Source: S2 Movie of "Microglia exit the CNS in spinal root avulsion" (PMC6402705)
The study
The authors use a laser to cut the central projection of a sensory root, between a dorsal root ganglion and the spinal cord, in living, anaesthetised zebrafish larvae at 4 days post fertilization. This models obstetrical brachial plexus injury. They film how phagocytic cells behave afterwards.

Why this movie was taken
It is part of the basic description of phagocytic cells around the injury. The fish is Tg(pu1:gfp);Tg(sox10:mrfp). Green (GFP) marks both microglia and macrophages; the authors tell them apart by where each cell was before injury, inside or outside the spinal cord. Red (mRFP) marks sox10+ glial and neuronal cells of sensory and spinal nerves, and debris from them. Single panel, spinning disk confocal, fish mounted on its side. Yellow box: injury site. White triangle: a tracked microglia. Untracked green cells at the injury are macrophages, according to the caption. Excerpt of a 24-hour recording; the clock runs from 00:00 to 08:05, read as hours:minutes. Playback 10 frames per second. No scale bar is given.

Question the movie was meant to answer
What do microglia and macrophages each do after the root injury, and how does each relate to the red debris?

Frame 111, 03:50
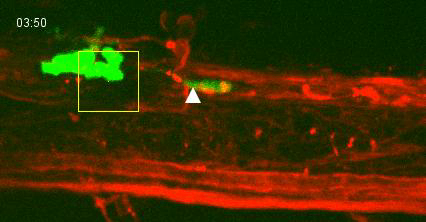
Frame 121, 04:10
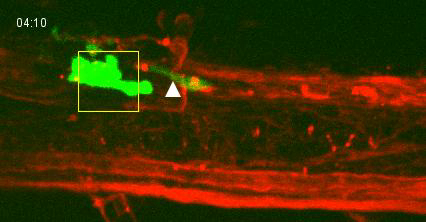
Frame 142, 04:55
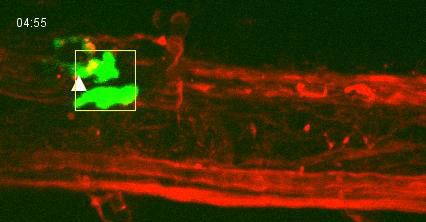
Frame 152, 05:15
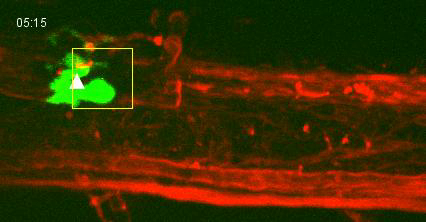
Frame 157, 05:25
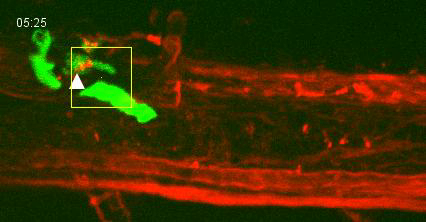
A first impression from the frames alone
A bright sox10+ body leaves the column and moves along the dorsal strand toward the wound. Seen: early on, a bright rounded or triangular mRFP body is part of the looped sox10+ column. From about 03:10-04:10 it separates on the wound-facing side and sits on the dorsal strand. Its distance from the column grows slowly until 08:05, and the column is left as a thin empty loop. It stays compact and bright, and around 07:05-07:20 a small mRFP spot lies ahead of it. No GFP cell rides on it, and the notes do not mention it. Inference: it could be (a) a sox10+ glial cell or neuron soma translocating toward the lesion, (b) a swelling carried along a degenerating axon, or (c) a strand being reeled in from its wound end, where dim GFP processes hold mRFP from 03:55. Option (c) would mean a phagocyte pulls on debris before engulfing it.

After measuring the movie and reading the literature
A red swelling creeps toward the wound
In one young zebrafish with a cut spinal root, one small bright swelling on a fine glial or nerve strand parted from its neighbours and crept slowly toward the wound for about five hours with no labelled immune cell seen on it; whether it is the end of a withdrawing strand, a small migrating cell or something pulled from the wound was not tested.

First, what is not tested. This is one body in one fish (1 of 1 followed). There is no nuclear marker, z-stack, sham larva or phagocyte-depleted movie of this structure, so its identity and the cause of its movement stay open. Of five other movies, one has a similar ring with a bright spot, and that spot did not leave in 224 minutes.

What is seen is firm. The red channel marks glia and neurons. Beside the cut, a bright red body sits on the wound-facing side of a looped column, at the root of a thin dorsal strand. Frames were aligned on the column and the body tracked every five minutes. For three hours it stays with the column, drifting slightly away from the wound. It then moves toward the wound at 4, then 9, then 3 px/h. Its gap from the column limb doubles from 19.5 px at 05:00 to 38 px at 08:05, while the limb holds still. The red link between them fades. No green cell was measured on it. With a scale guessed from a paper figure, the path is about 10 um and the body about 4 um wide.

Is a phagocyte reeling it in? The evidence is mixed. Against it, a hump on the strand ahead was back in its original place at 05:00 although the body had already advanced, and the body kept moving after green at the strand end had faded. For it, bright green cells covered the strand's wound end from about 02:00, before the body left; the fastest movement largely overlaps the later dim green contact, and the body slows afterwards. The hump also shifted about 4 px toward the wound for a while, and cannot be followed during the fastest phase. I put reeling at about 12%: less likely, not excluded.

The body may instead be the swollen end of a process withdrawing along its own path (about 45%): the link behind it vanishes and it is small. Yet it was already ring-like at the start, and a cut axon normally draws back from a cut, not toward it. Or it may be a small migrating cell (about 30%): it steps with two lobes and has a bead ahead. These files cannot separate the two.

The nearest paper opened shows zebrafish axon fragments breaking down toward the cut within hours. What is left as new is one moving swelling. The source paper counts red debris; its searched text and the nine figures opened do not show this event, though six figures were not opened.

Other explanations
1) Small sox10+ cell translocating along the strand toward the lesion: about 30%. For: ring-like look with a darker centre, saltatory lobed steps, leading bead. Against: small; no visible nucleus; one event. 2) Strand or body pulled from the wound end by a phagocyte: about 12%, raised on rechecking. For: bright GFP cells covered the strand's wound end from about 02:00 to 03:30 (green 253-255 at 02:10-03:10), so GFP contact precedes departure; dim GFP with red inclusions stayed there to about 06:10; the fastest phase (05:00-06:40) largely overlaps that contact and speed drops from 8.8 to 3.4 px/h after it. The hump shifted 3.7 px toward the wound at 02:30-03:30. Against: the hump returned and was at 141 at 05:00 while the body had already advanced; the body kept moving, 149.4 to 141.4 px from 06:10 to 07:10, while strand-end green fell to 44 at 06:40 (near background, though 54 at 07:10). The hump test does not cover 05:00-06:40. 3) Degenerating fragment carried passively: about 10%. For: strand ahead dims from 107 to 76; timing fits zebrafish Wallerian fragmentation. Against: one direction for 5 h. 4) Drift, focus exchange or separate objects: about 3%. Against: column limb holds position and the body is tracked every 5 min; without the z-stack this is not fully excluded.

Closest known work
Nearest opened: PMC3780720 (passages read): zebrafish larval lateral-line axons after laser axotomy degenerate at both cut ends, then after a lag bead and fragment from about 3 h, in detached fragments from the far end back toward the cut. Same: larval zebrafish, laser cut, hours-scale timing, loss progressing toward the lesion. Differs: fragmentation rather than one persistent moving swelling; different nerve and label. Left as new: only one slow movement of a single sox10+ swelling toward a root lesion. Not opened, title and abstract only: PMC4437044 (axonal dieback in injured mouse cord), PMC9207214 (oligodendrocyte-lineage cells at the zebrafish dorsal root entry zone), PMC6996490 (zebrafish root avulsion and axon regeneration). No matching report found in the searches, which cover openly licensed titles and abstracts only.

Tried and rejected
Whole-image drift (registration, column limb). Mass gain: not measurable, red saturated. Matching steps to GFP retraction: not usable, because the largest steps partly reflect a two-lobed shape. My earlier argument that departure precedes phagocyte contact is withdrawn: it precedes the tracked microglia, but bright GFP cells already lay at the strand end from about 02:00. Spot readings at y 49 were the yellow box line and were discarded. S10's ring is not a repeat.

